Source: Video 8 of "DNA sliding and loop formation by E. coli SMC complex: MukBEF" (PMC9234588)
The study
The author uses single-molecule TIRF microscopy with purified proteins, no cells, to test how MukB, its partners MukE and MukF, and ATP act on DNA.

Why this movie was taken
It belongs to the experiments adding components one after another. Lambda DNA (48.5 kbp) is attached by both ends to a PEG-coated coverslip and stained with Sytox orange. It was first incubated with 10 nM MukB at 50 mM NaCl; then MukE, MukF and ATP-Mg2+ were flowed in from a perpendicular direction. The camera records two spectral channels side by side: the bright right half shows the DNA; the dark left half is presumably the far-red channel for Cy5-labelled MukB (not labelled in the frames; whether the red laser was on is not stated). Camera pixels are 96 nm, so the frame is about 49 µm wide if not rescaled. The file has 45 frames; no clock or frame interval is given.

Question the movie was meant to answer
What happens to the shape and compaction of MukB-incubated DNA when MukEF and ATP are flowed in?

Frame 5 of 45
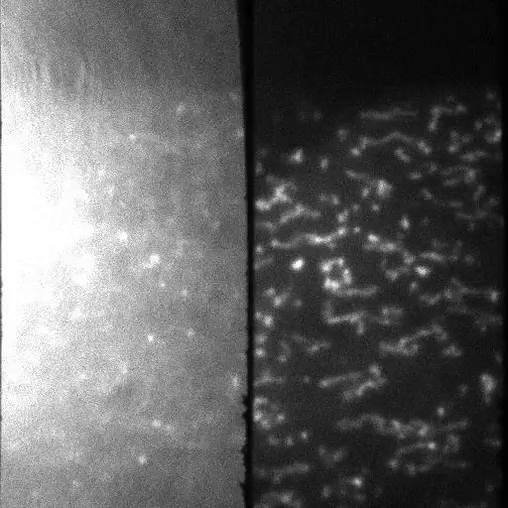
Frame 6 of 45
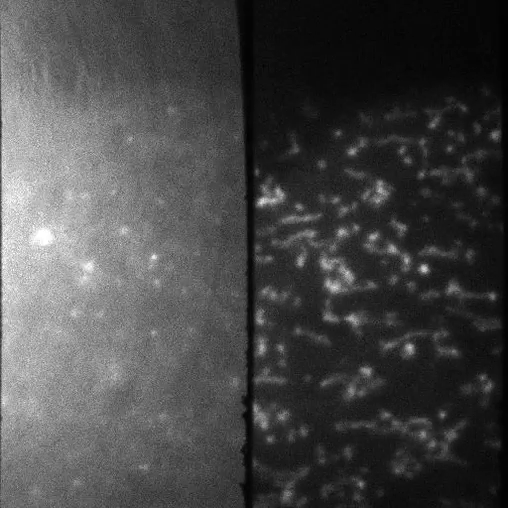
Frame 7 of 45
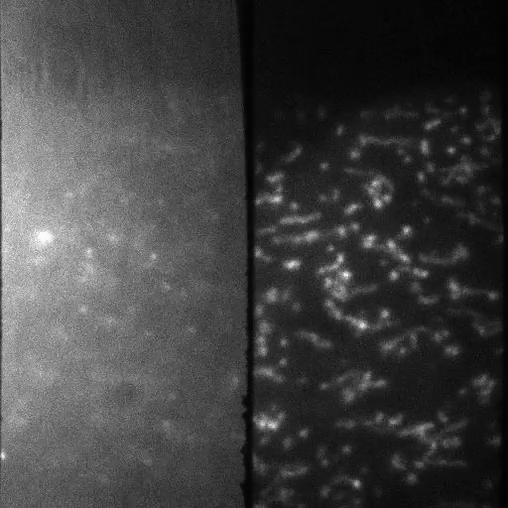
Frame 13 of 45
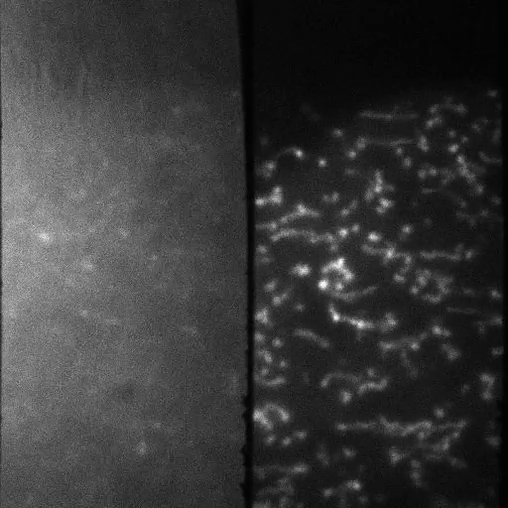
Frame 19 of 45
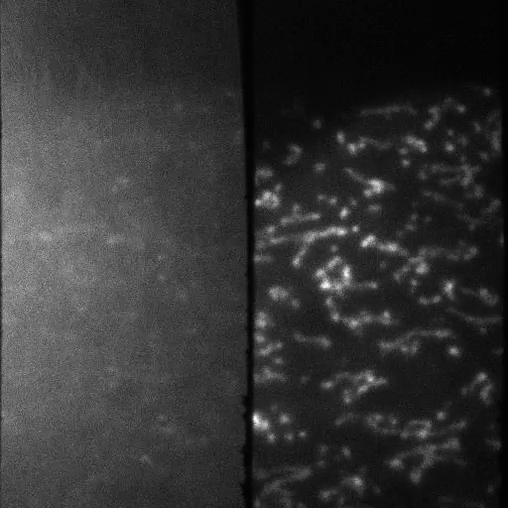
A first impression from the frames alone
A small MukB spot seems to persist for more than 20 frames, wandering within about a micrometre on a tethered strand. Seen: a compact far-red spot recurs in nearly the same small area in frames 5, 12-14, 17-19, 21-25, 27 and 28. It shifts by up to roughly a micrometre between frames and shows no steady directed travel. Frames 6-11 are less clear. Over the same period the large spot higher up fades strongly. My notes treated small spots as coming and going and missed this recurrence. Inference: a MukB cluster may be stably bound to slack DNA and carried by its thermal motion, which differs from a fixed surface deposit. If it is one cluster, uniform Cy5 bleaching cannot by itself explain the faster fading of the large spot, unless red illumination is weaker here. Successive MukB molecules visiting one flexible DNA site remain possible.

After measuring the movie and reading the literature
MukB spot rides one DNA for many seconds
In one recording, one small glowing patch, probably labelled MukB protein, stays with one loosely tethered DNA for about 12 seconds or more, although the paper probably shows this recording as an example of MukB not staying on DNA when ATP is present.

What could not be tested comes first: the chemistry of this recording is uncertain, there is no independent repeat or matched control, and neither the identity of the dye nor exchange of molecules could be checked.

MukB is a ring-shaped protein that helps to fold the E. coli chromosome. The question is whether one small far-red spot is MukB held on a DNA, or chance flicker.

The spot is real. It stands above SNR 6 in 22 of the 24 frames 5-28, including frames 6-11, and outranks every other window of the field. Leakage from the DNA dye does not explain it: at the same DNA with the red laser off the left channel reaches at most 3.4 units, while 22 of the 24 frames reach at least 13.9; frame 26 is no brighter than leakage.

It moves with the DNA. The DNA signal beneath it is 24.3 in the same frame against 5.2 when frames are shuffled, and steps follow an independently found DNA peak with r about 0.9. At finer sampling the step correlation is lower, 0.61 and 0.55.

That finer sampling comes from mmc4, which is the same recording with a clock. One frame here is about 0.65 s. In mmc4 the spot is found in 121 of 124 frames over 12 s. A free linker nevertheless breaks it into three tracks, and its brightness is flat in the middle of the movie before falling. One bound cluster riding slack DNA is the simplest reading; replacement by new molecules at one site remains open.

The large spot is almost immobile, ignores the DNA, and fades twice as fast where red background is about twice as bright, so uneven bleaching is enough.

Other spots behave similarly: at threshold 4, 34 tracks against none in inverted images, the ten longest all above their shuffled DNA control, one barely; at threshold 5 one of ten is not.

Captions matched by order and content suggest S6 (MukB with ATP) for this file and S2 (MukBEF with ATP) for mmc4. Under either numbering one recording carries two captions. For S2 and S6 the text says stable association is not seen; if the movie is S8, stable clusters are what the paper reports. A related bacterial SMC is known to sit on DNA and form clusters with or without ATP.

What stays is narrow: one DNA-riding spot in one recording. Original camera files with a confirmed condition, with and without ATP, would decide its meaning.

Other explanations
1) Exchange of successive MukB at one flexible DNA site: about 0.17. For: the flat middle of the intensity curve and dips at frames 16 and 26. Against: gaps of at most about 0.2 s at 0.1 s sampling, late decay, and brightness partly following DNA brightness (rho 0.46 and 0.36), as movement out of the evanescent field would give. Not excluded.
2) Red-fluorescent impurity or aggregate on the DNA: about 0.07. Imaging cannot exclude it.
3) Sytox bleed-through: about 0.02, against laser-off controls. For: the left/right ratio at DNA peaks in the target window (median 0.39, 10th-90th percentile 0.07-0.81) overlaps the tail of other DNA peaks (95th percentile 0.37, 99th 0.59), so the site is strong, not unique.
4) Unrelated spots or noise: about 0.01 (window null and permutation).
5) Fixed deposit: about 0.01 (range 2-3 um, following DNA).

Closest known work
PMC9234588 (opened, source): wild-type MukBEF clusters on bulbs after sequential addition (fig 3C-D) and MukB-EQ moving with DNA (fig 3F). Same: Cy5 signal riding DNA. Left as new: one such spot on slack DNA in a recording probably captioned as showing no stable binding.
PMC4725763 (passages opened), nearest other paper: B. subtilis SMC statically bound or diffusing on flow-stretched DNA, forming clusters with and without ATP; static molecules move with DNA fluctuation. Different protein and stretched DNA.
Seen only as search results, not opened: PMC6765140, PMC4937444, PMC8934648, PMC13539107.

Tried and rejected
Rejected by measurement: bleed-through as the main source, noise, fixed deposit, unrelated spots. The faster fading of the large spot needs no special biology.
Not done: counting MukB by bleaching steps (brightness varies with height above the surface; compressed 8-bit video); a no-ATP or no-MukB control under the same imaging; a null for the windowed tracker in mmc4, which always picks the brightest peak in its window and so could switch to a neighbouring spot; tracking in mmc12, opened as a positive control but only viewed. In the free linker the target splits into 0.9-4.4, 4.5-8.8 and 8.9-12.0 s, so continuity across those breaks rests on the windowed tracker.

